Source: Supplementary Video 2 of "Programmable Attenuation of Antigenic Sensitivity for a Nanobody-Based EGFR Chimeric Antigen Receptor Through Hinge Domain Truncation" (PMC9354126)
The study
The authors build chimeric antigen receptors (CARs) that use camelid single-domain antibodies against human EGFR, put them into human T cells, and test how the cells respond to target cells with different amounts of EGFR.

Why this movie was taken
It is part of the first test of primary human CAR-T cells, in a set of co-cultures with different target lines. Here the targets are SKOV3 ovarian tumour cells (EGFR-high), carrying nuclear mKate2 (red). Donor T cells were transduced with lentivirus encoding an EGFR CAR (from the text, most likely sdAb021 with a 41BB signalling domain; the caption does not name it) plus a GFP marker (green), so untransduced T cells are not green. The cells were plated together at low density in a 96-well plate; the exact ratio for this movie is not stated. Single panel, phase image with red and green overlaid, live-cell imager. One frame every 2 h for 7 days; clock printed bottom right. Scale bar 400 µm; field 1.04 x 0.78 mm.

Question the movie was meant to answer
What happens over time to the number and appearance of the red tumour cells and the green CAR-T cells when they are cultured together?

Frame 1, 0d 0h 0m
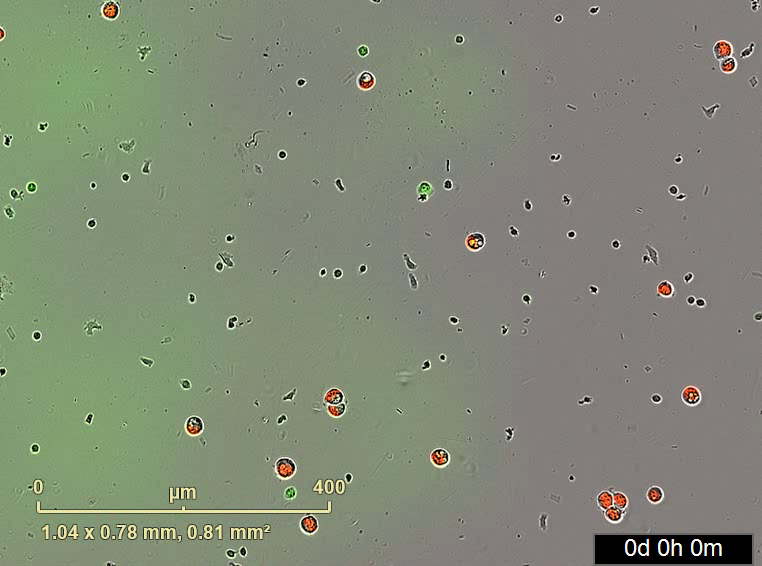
SKOV3 ovarian tumour cells and donor T cells share this well, and the question is whether an EGFR-directed CAR lets the T cells control the tumour. The CAR's single-domain antibody binds EGFR directly on the tumour surface, with no need for peptide-MHC. In CAR-T cells generally, that clustering signals through CD3ζ, with 41BB as the likely costimulatory domain here, and drives release of perforin and granzymes, cytokine secretion and proliferation. Tumour killing and T-cell expansion over days would therefore be two readouts of the same recognition event, opposed by the tumour's own growth.

At this point neither has begun. About 18 mKate2-positive tumour cells are spherical and scattered, some in twos and threes, as expected of cells just detached and replated that have not yet spread on the plastic. Far smaller round cells, several dozen, are probably mostly resting or unstimulated T cells, mixed with dead cells and fragments. Only about four show clear GFP, so visibly transduced cells are a small minority, though dim expressers could be missed; the diffuse green haze is background, not cells. Two GFP-positive cells already lie within about 40 µm of a tumour cell, but most tumour cells have no CAR-T neighbour, so the T cells will probably have to migrate to find targets.

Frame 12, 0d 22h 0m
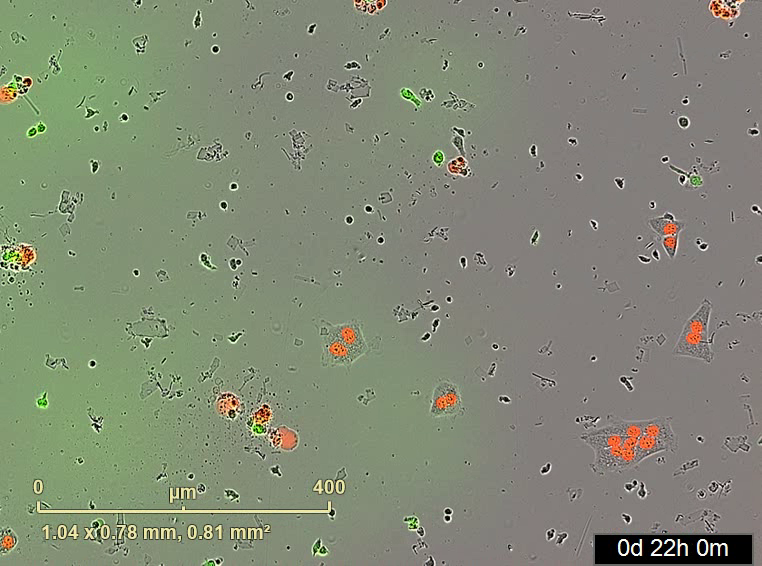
The CAR-T cells have begun killing where they reach a tumour cell, while tumour cells elsewhere keep dividing. Most SKOV3 cells attached and spread within about 4-8 h, and several GFP-positive cells became elongated, as migrating T cells do. A GFP-positive cell touched one newly spread, two-nucleus tumour cell or pair from 2 h, two GFP-positive cells lay there at 6 h, perhaps after a division, and by 10 h the target was a blebbed corpse: about 8 h from first contact to collapse. A second tumour cell collapsed by 12 h, with a GFP-positive cell about 50 µm away and touching it by 14 h. The neighbour of the first corpse, with a GFP-positive cell beside it from 12 h, collapsed by 18 h, possibly through serial killing, though 2 h sampling cannot prove it is the same T cell. Blebbing and fragmentation fit granzyme-driven apoptosis; one corpse is now swollen with diffuse mKate2, suggesting secondary loss of nuclear and membrane integrity.

Away from GFP-positive cells, a group of four tumour cells, one in mitosis at 12 h, now has about seven nuclei. GFP-negative small cells lie near such survivors without evident killing, consistent with CAR dependence. GFP-positive cells have risen to roughly ten, but some appeared by 4 h, so arrival or brightening probably contributes alongside any division.

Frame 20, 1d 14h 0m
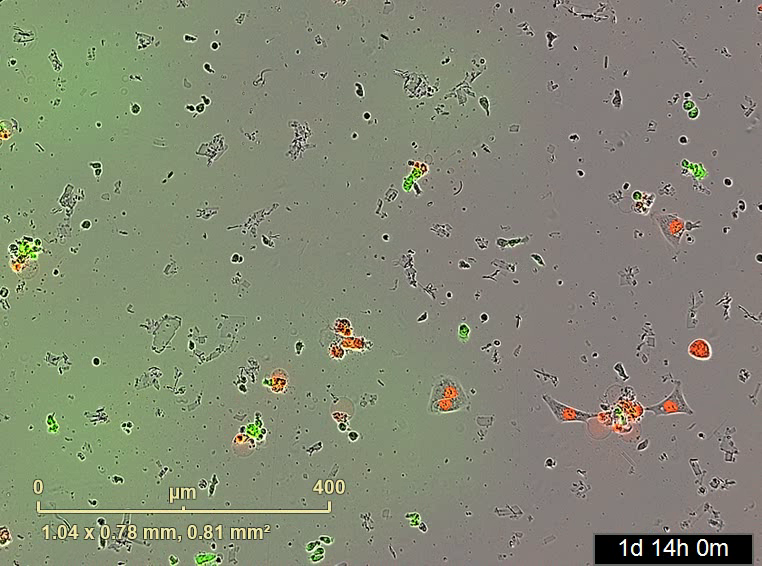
Killing now outpaces tumour growth: the SKOV3 cells that had been dividing out of reach have been found, and roughly fifteen intact nuclei have fallen to about six. In the seven-nucleus group, small cells reached one edge by 1d 0h and the first tumour cell there collapsed by 4 h. Death then spread through the core by 8 h, with GFP-positive cells among the corpses, leaving two elongated survivors beside them. Swollen, diffusely mKate2-filled remnants again suggest membrane failure after apoptosis.

A pair touched by small cells without clear GFP began to collapse at 1d 0h and was dead by 2 h, when faint GFP showed between the corpses; brighter GFP-positive cells had been waiting about 65 µm away. A group that had grown to four nuclei collapsed between 10 and 12 h, after small, GFP-negative or dim cells had sat on it since 2 h. Dim CAR-T cells or visits missed between frames could therefore explain both, although bystander effects remain possible. A nearby uncontacted tumour cell pair persists.

GFP-positive cells have roughly doubled to about twenty, often clustered at corpses, consistent with antigen-driven proliferation plus recruitment. One newly rounded tumour cell could be mitotic or dying.

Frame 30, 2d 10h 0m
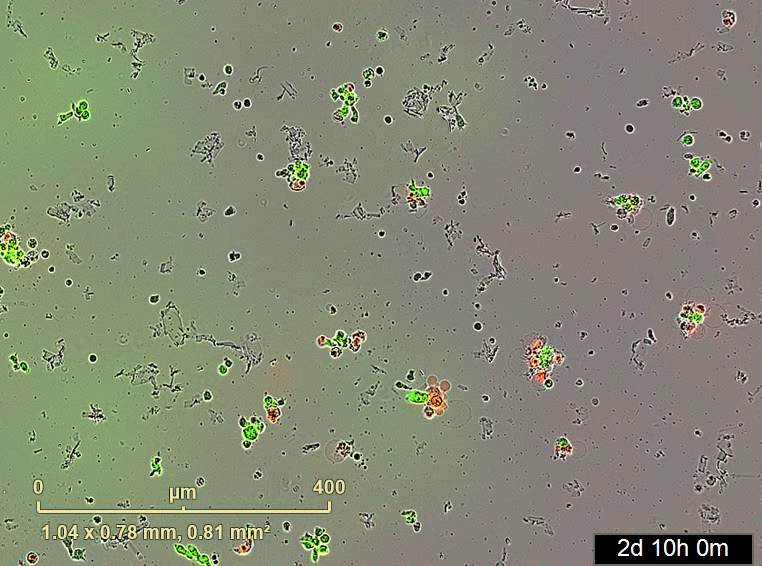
The CAR-T cells have now cleared the field: no intact, spread SKOV3 cell remains, and mKate2 persists only in shrunken, blebbed or swollen corpses. The tumour cell beside an earlier corpse collapsed by 1d 16h. By 18h three elongated tumour cells formed a chain where the rounded cell had been, so that cell was probably mitotic. All three were lost by 20h, showing that division merely added targets.

One cell of the isolated pair shrank by 20h; GFP-positive cells had come within about 55 µm of it by 18h, so a brief attack could have fallen between frames. Its partner survived until a GFP-positive cell arrived at 2d 4–6h, then rounded and blebbed by 10h, the clearest approach-then-death sequence of this interval.

GFP-positive cells have at least doubled to roughly fifty, many in tight groups on corpses. Small groups away from corpses also grew, favouring proliferation over recruitment alone. Expansion probably reflects earlier CAR–EGFR signalling, and should slow as antigen runs out.

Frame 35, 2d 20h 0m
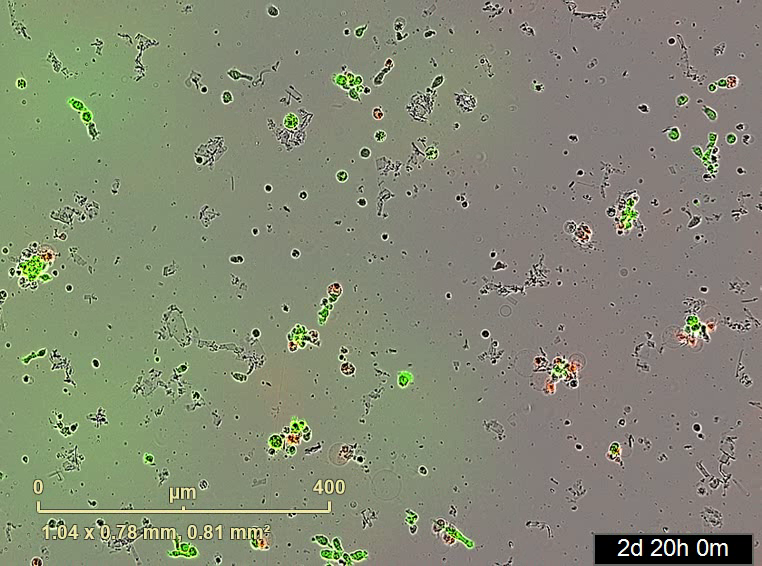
The CAR-T cells have passed from killing to moving through a field with no visible living target. No spread SKOV3 cell with an intact nucleus has reappeared, and most mKate2 remnants are smaller, dimmer and more broken up, so the corpses are probably leaking and being pulled apart.

The T cells stay polarised and motile. By 2d 12h one GFP-positive cell had apparently hauled a corpse roughly 150 µm in 2 h; by 14h that corpse lay farther on without it. Another remnant travelled with GFP-positive cells over the whole interval. Corpses may therefore still offer EGFR or simple adhesion, so a T cell touching one is not evidence of new killing.

Some groups have loosened into single cells, and more dim GFP-positive cells appear between corpses. Their number has risen only modestly, perhaps to about sixty, though clumps blur the count. Large, round GFP-positive cells look like activated blasts, so some proliferation probably continues from earlier stimulation.

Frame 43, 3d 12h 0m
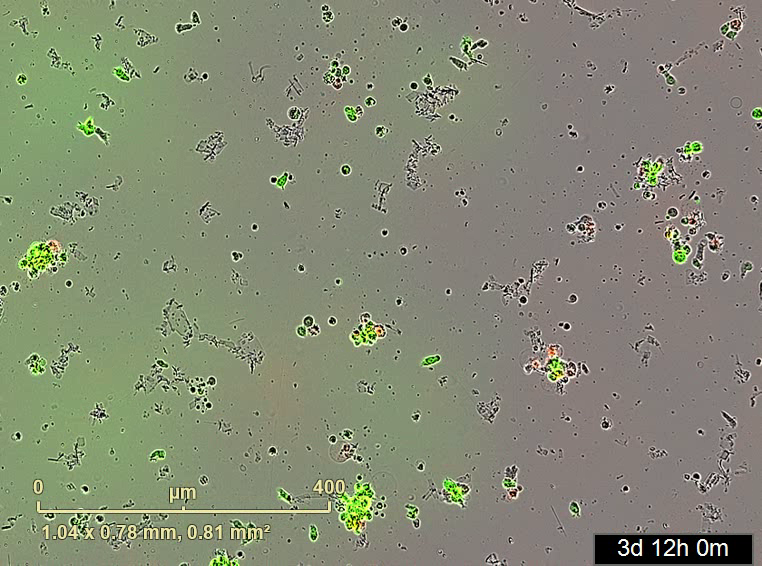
The CAR-T population is now regrouping more than visibly expanding. No spread SKOV3 cell with an intact nucleus has reappeared, and the remaining mKate2 is confined to shrinking fragments, most of them held within T-cell groups.

These groups travel: one at the far side from the large left-edge aggregate carried its corpse roughly 100 µm by 3d 6h, then loosened by 3d 12h. The lower groups shifted and apparently joined, leaving a compact aggregate of a dozen or more GFP-positive cells around mKate2 debris, while another settled nearby. Activated T cells adhere to one another through LFA-1 and ICAM-1 in mouse tumours (PMC6143661); here, that adhesion and residual EGFR on debris could both contribute.

GFP-positive numbers show no clear further rise, as expected if antigen-driven division is waning, although stacking hides cells and some division could continue. Because whole groups move and merge, the size of a group is now a poor guide to division within it. Elongated single cells still patrol between groups.

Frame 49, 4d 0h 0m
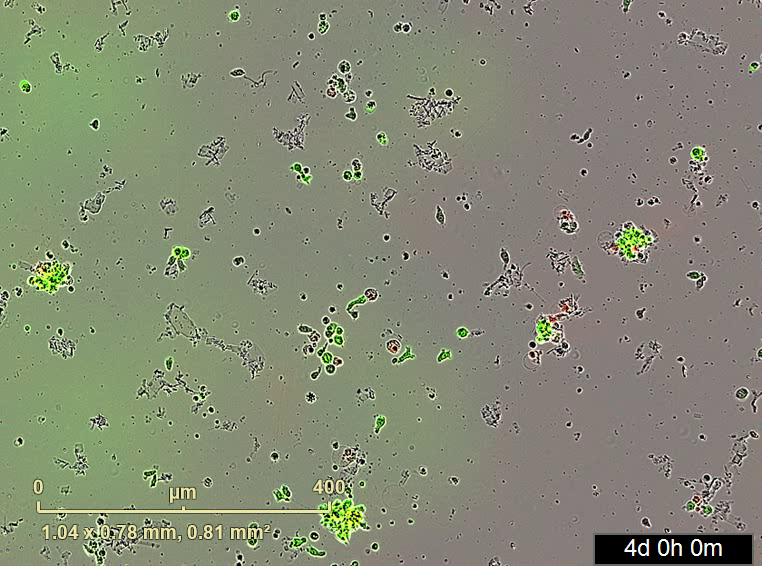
The CAR-T cells keep merging into aggregates, while at least one has probably divided with no living target in view. Below the centre, a lone, elongated GFP-positive cell rounded up by 3d 18h, two cells lay touching in its place by 20h, and they had separated by 22h. That sequence fits mitosis, although a newcomer could have arrived between frames. Residual CAR or cytokine signalling from earlier killing could sustain such late divisions, but total GFP-positive numbers still show no clear rise.

The lower satellite group appears to have joined the large aggregate by 20h, and two groups on the right fused by 22h, then travelled on together. The central group instead left a rounded, mKate2-positive corpse behind by 16h and loosened by 4d 0h. Corpse adhesion is therefore not essential to hold a group together, which favours T cell–T cell adhesion. No spread SKOV3 cell has reappeared, so tumour control still holds within this field.

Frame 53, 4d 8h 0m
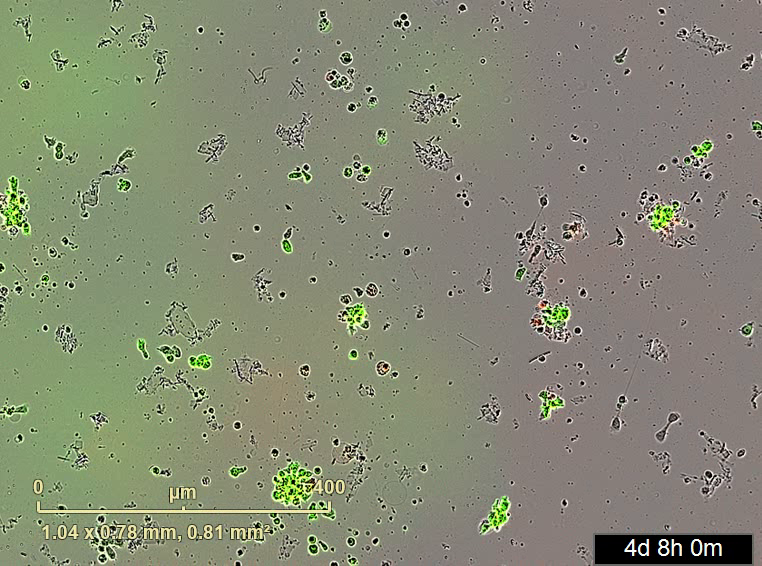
The CAR-T cells are still building travelling aggregates, and they now do so without a visible corpse as a core. Three or so single GFP-positive cells right of the central group drew together by 4d 2h to 4h. They held as a small mKate2-free cluster, which apparently then moved about 150 µm between 6h and 8h. The loosened central group also re-compacted by 4h, leaving its old mKate2-positive corpse nearby. Both strengthen the case for T cell–T cell adhesion, perhaps LFA-1/ICAM-1, over attachment to residual EGFR.

The large aggregates wander without a common heading: the upper-right one moved out and partly back, and the left-edge one is now leaving the field. Another group appeared near the lower edge by 8h, probably from outside, so local counts cannot separate division from traffic. Small, elongated GFP-negative or dim cells, probably T cells, also remain motile.

No spread, mKate2-positive SKOV3 cell has reappeared, so the T cells remain active well after their last visible target died.

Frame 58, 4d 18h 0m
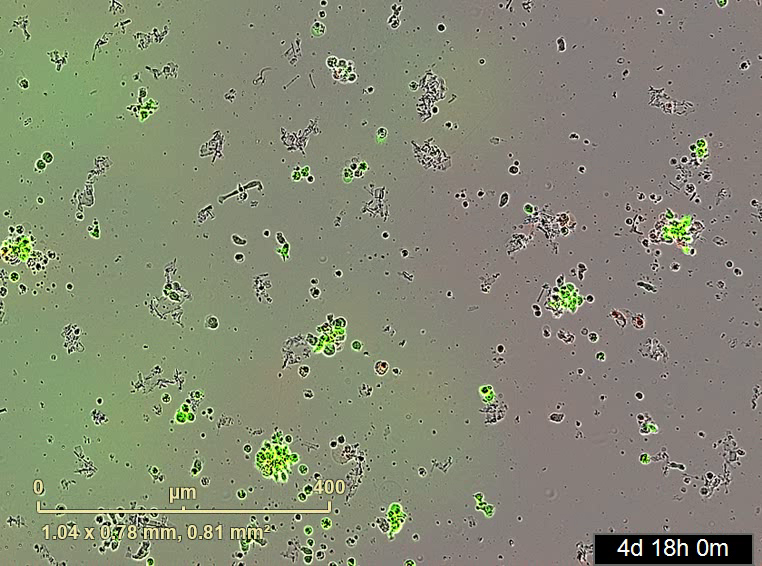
The CAR-T cells' aggregates behave as dynamic assemblies that gain, shed and exchange cells. The large lower group had fewer cells around its core by 4d 10h, with several GFP-positive cells loose beside it, then re-compacted by 14h to 16h. The central group took in neighbouring round cells, some GFP-negative or dim. By 18h it apparently held a debris patch that had moved about 80 µm in 2 h, probably pulled by the motile T cells.

The right-hand group separated from its mKate2-positive remnant by 12h and stayed compact as the remnant ended up farther away, further support for T cell–T cell adhesion. A smaller group without mKate2 thinned to two or three cells, so that adhesion is reversible. The left-edge aggregate, which I described as leaving, returned.

GFP-positive numbers show no clear net rise, so residual division cannot be separated from traffic. No spread, mKate2-positive SKOV3 cell has reappeared; clearance persists here.

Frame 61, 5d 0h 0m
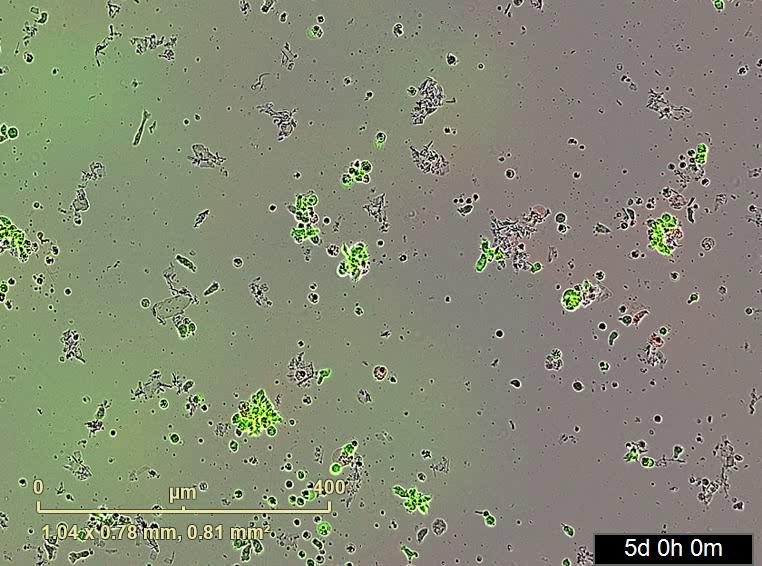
The CAR-T aggregates keep travelling and fusing, now apparently drawing in a group made mostly of dim or GFP-negative cells. That group moved down from the upper field by 4d 22h while a GFP-positive group approached from the left. By 5d 0h they had probably joined near the upper centre. Such mixing suggests that group adhesion does not require high CAR expression, although dim CAR-positive cells could be present.

The central group left its debris patch by 20h, moved about 130 µm by 22h and then partly returned, so its hold on debris was temporary. Another small GFP-positive group and its debris apparently travelled more than 200 µm by 22h, to a larger debris patch. The lower aggregate carried an mKate2-positive fragment throughout.

GFP-positive cells reached an old, weakly mKate2-positive corpse by 5d 0h, but this shows contact, not new killing. No spread, mKate2-positive SKOV3 cell has reappeared, and CAR-T numbers show no clear net change.

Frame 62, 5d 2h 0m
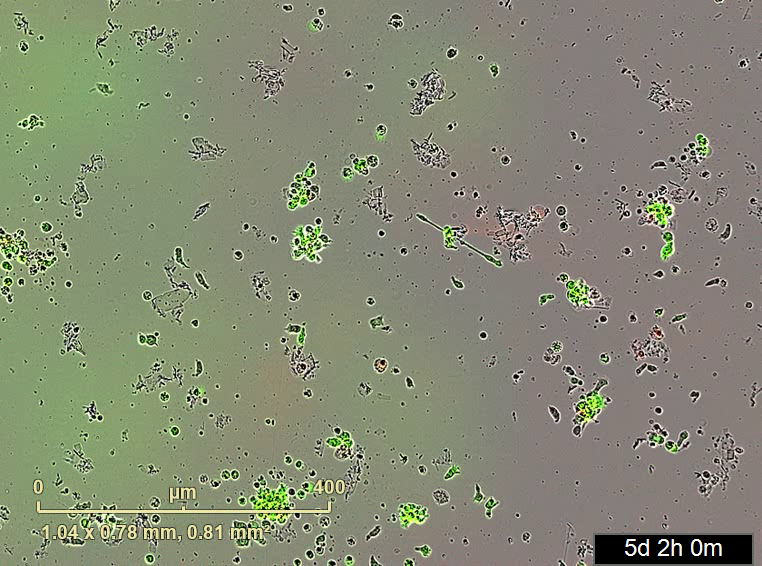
The CAR-T cells are still sorting into motile groups, while some stretch dramatically between adhesion sites. The lower aggregate travelled about 125 µm as a unit, reaching the loose round cells near the lower edge, so internal adhesion withstood its migration. Its smaller neighbour drew in its elongated members and rounded up.

GFP-positive cells left the old corpse they had reached by 5d 0h, and near it two long, thin processes now extend from a small group, one ending in a GFP-positive, cell-like swelling. These are probably stretched trailing tails (uropods) or tethers between cells pulling apart; one frame cannot tell which.

On the right, a compact GFP-positive group containing mKate2 debris has appeared about 140 µm from a remnant that has vanished from its old place. Cells shed by the now smaller right-hand aggregate may have hauled it, but 2 h sampling leaves its origin uncertain.

No spread, mKate2-positive SKOV3 cell has reappeared, and CAR-T numbers show no clear net change.

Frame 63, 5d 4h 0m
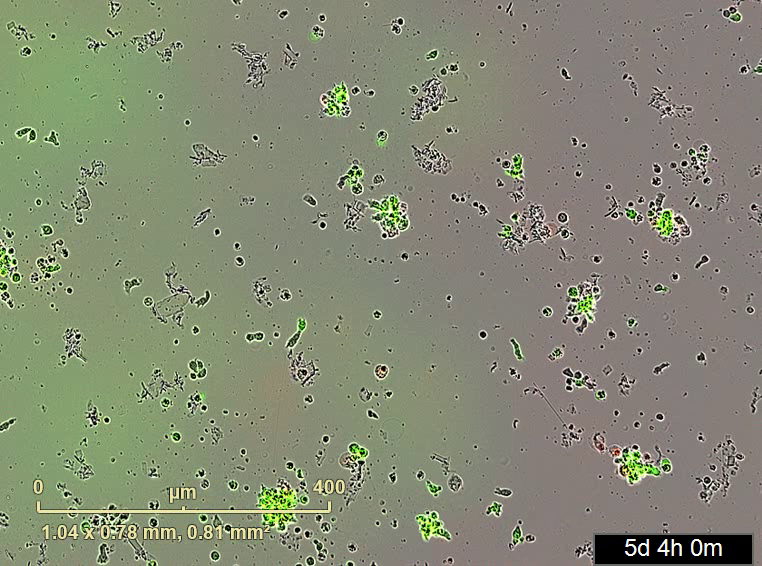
The CAR-T cells have resolved the stretched processes near the old corpse within 2 h, so these were transient, as expected of trailing uropods or tethers that retract or snap. The small group that bore them is gone from its place, and GFP-positive cells now sit along the edge of the neighbouring, weakly mKate2-positive debris, roughly 80 µm away. They are probably the same cells, back in contact with a corpse that was already dead.

Whole aggregates are still migrating without a shared heading. The two central groups have separated, one now in the upper field and one to the right, each displaced by roughly 120 µm, although which went where is unclear. The right-hand, debris-carrying aggregate moved about 100 µm down and outward. mKate2-positive remnants now lie beside it, either shed from its core or pulled from the patch that has disappeared above.

No spread, mKate2-positive SKOV3 cell has reappeared, and GFP-positive numbers show no clear net change, so motility again persists without visible living targets.

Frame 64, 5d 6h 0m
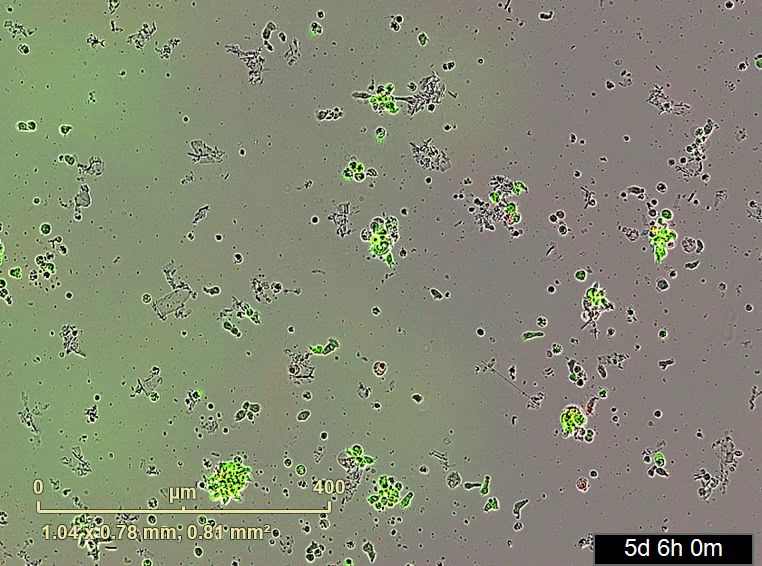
The CAR-T aggregates are still being displaced, but not all of that movement is necessarily migration. The large lower aggregate and its smaller neighbour each shifted about 75 µm in nearly the same direction, while the lower-right aggregate moved about 110 µm on a similar heading. A cell-free fibre and the large central-right debris patch also moved that way, whereas attached corpses stayed put. Gentle medium flow could therefore be carrying loosely attached groups, so my earlier notes credited T-cell motility too readily for aggregate travel.

Individual T cells still show active behaviour. In the upper field, the aggregate moved the other way and now bridges to debris by a thin process, with an elongated cell on its far side. GFP-positive cells are also newly present on another old debris patch, while the lower-right aggregate separated from some of its mKate2-positive remnants.

No spread, mKate2-positive SKOV3 cell has reappeared, and CAR-T numbers show no clear net change.

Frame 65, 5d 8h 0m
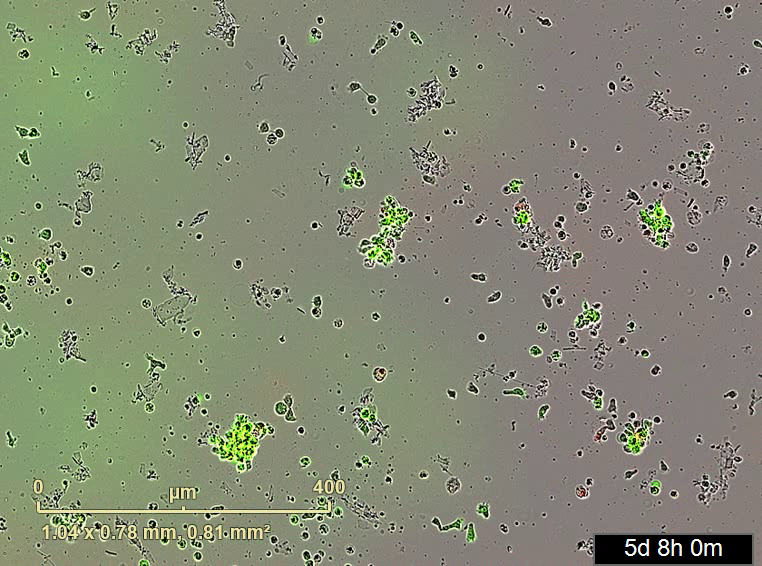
The CAR-T aggregates have fused again near the centre, and this time their headings differ. The upper-field group has left its debris and now probably forms the upper lobe of a dumbbell-shaped aggregate with the central group, which implies a journey of about 160 µm in 2 h. Two cells joined by a thin process lie near its old place, probably shed members still tethered. Meanwhile the large lower aggregate moved about 55 µm upward and the lower-right one about 85 µm outward, while the cell-free fibre stayed close to where it was. One shared flow fits this interval poorly; T-cell motility probably contributes, though local drift remains possible.

The smaller lower aggregate is gone from its place. It may have joined the looser, lobed large aggregate or dispersed, as single GFP-positive cells lie nearby.

The isolated mKate2-positive corpse is unmoved and unattended. No spread, mKate2-positive SKOV3 cell has reappeared, and with stacking and fusion, CAR-T numbers show no clear net change.

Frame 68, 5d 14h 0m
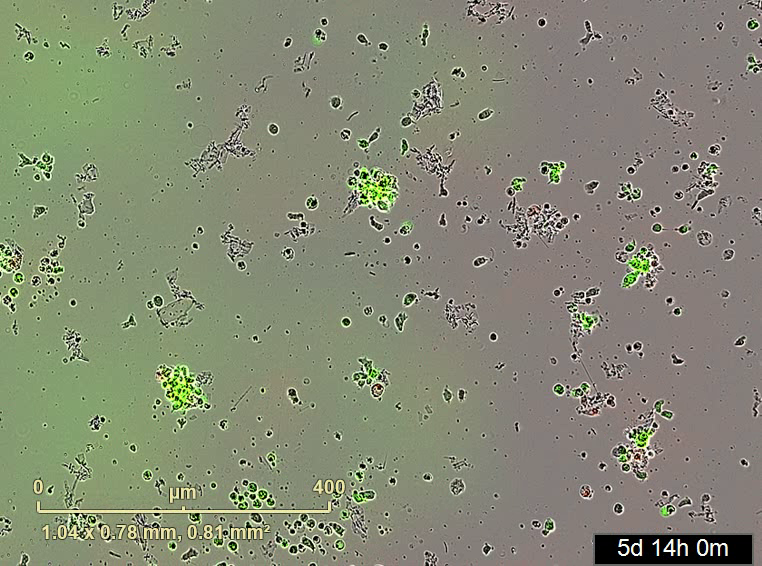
The CAR-T aggregates prove less permanent than "fused" implied: the central dumbbell I described had already come apart by 5d 10h, leaving one compact GFP-positive group. By 12h two looser groups with protruding, elongated cells lay there about 130 µm apart, and by 14h a single large, compact aggregate sat about 150 µm from one of their positions, probably from their merging. A large aggregate that appeared on the left at 10h could be a lobe, the lower aggregate or a newcomer; I cannot trace it. Rapid joining and separation fit weak, reversible T cell–T cell adhesion, though drift may help, since loose debris moved while attached debris stayed put.

Another large aggregate moved roughly 140 µm upward from the lower edge after 12h, near loose round GFP-positive cells it may have shed.

A small GFP-positive group reached the long-isolated mKate2-positive corpse by 14h; that corpse was already dead, so this is contact, not killing. No spread SKOV3 cell has reappeared, and CAR-T numbers show no clear net change.

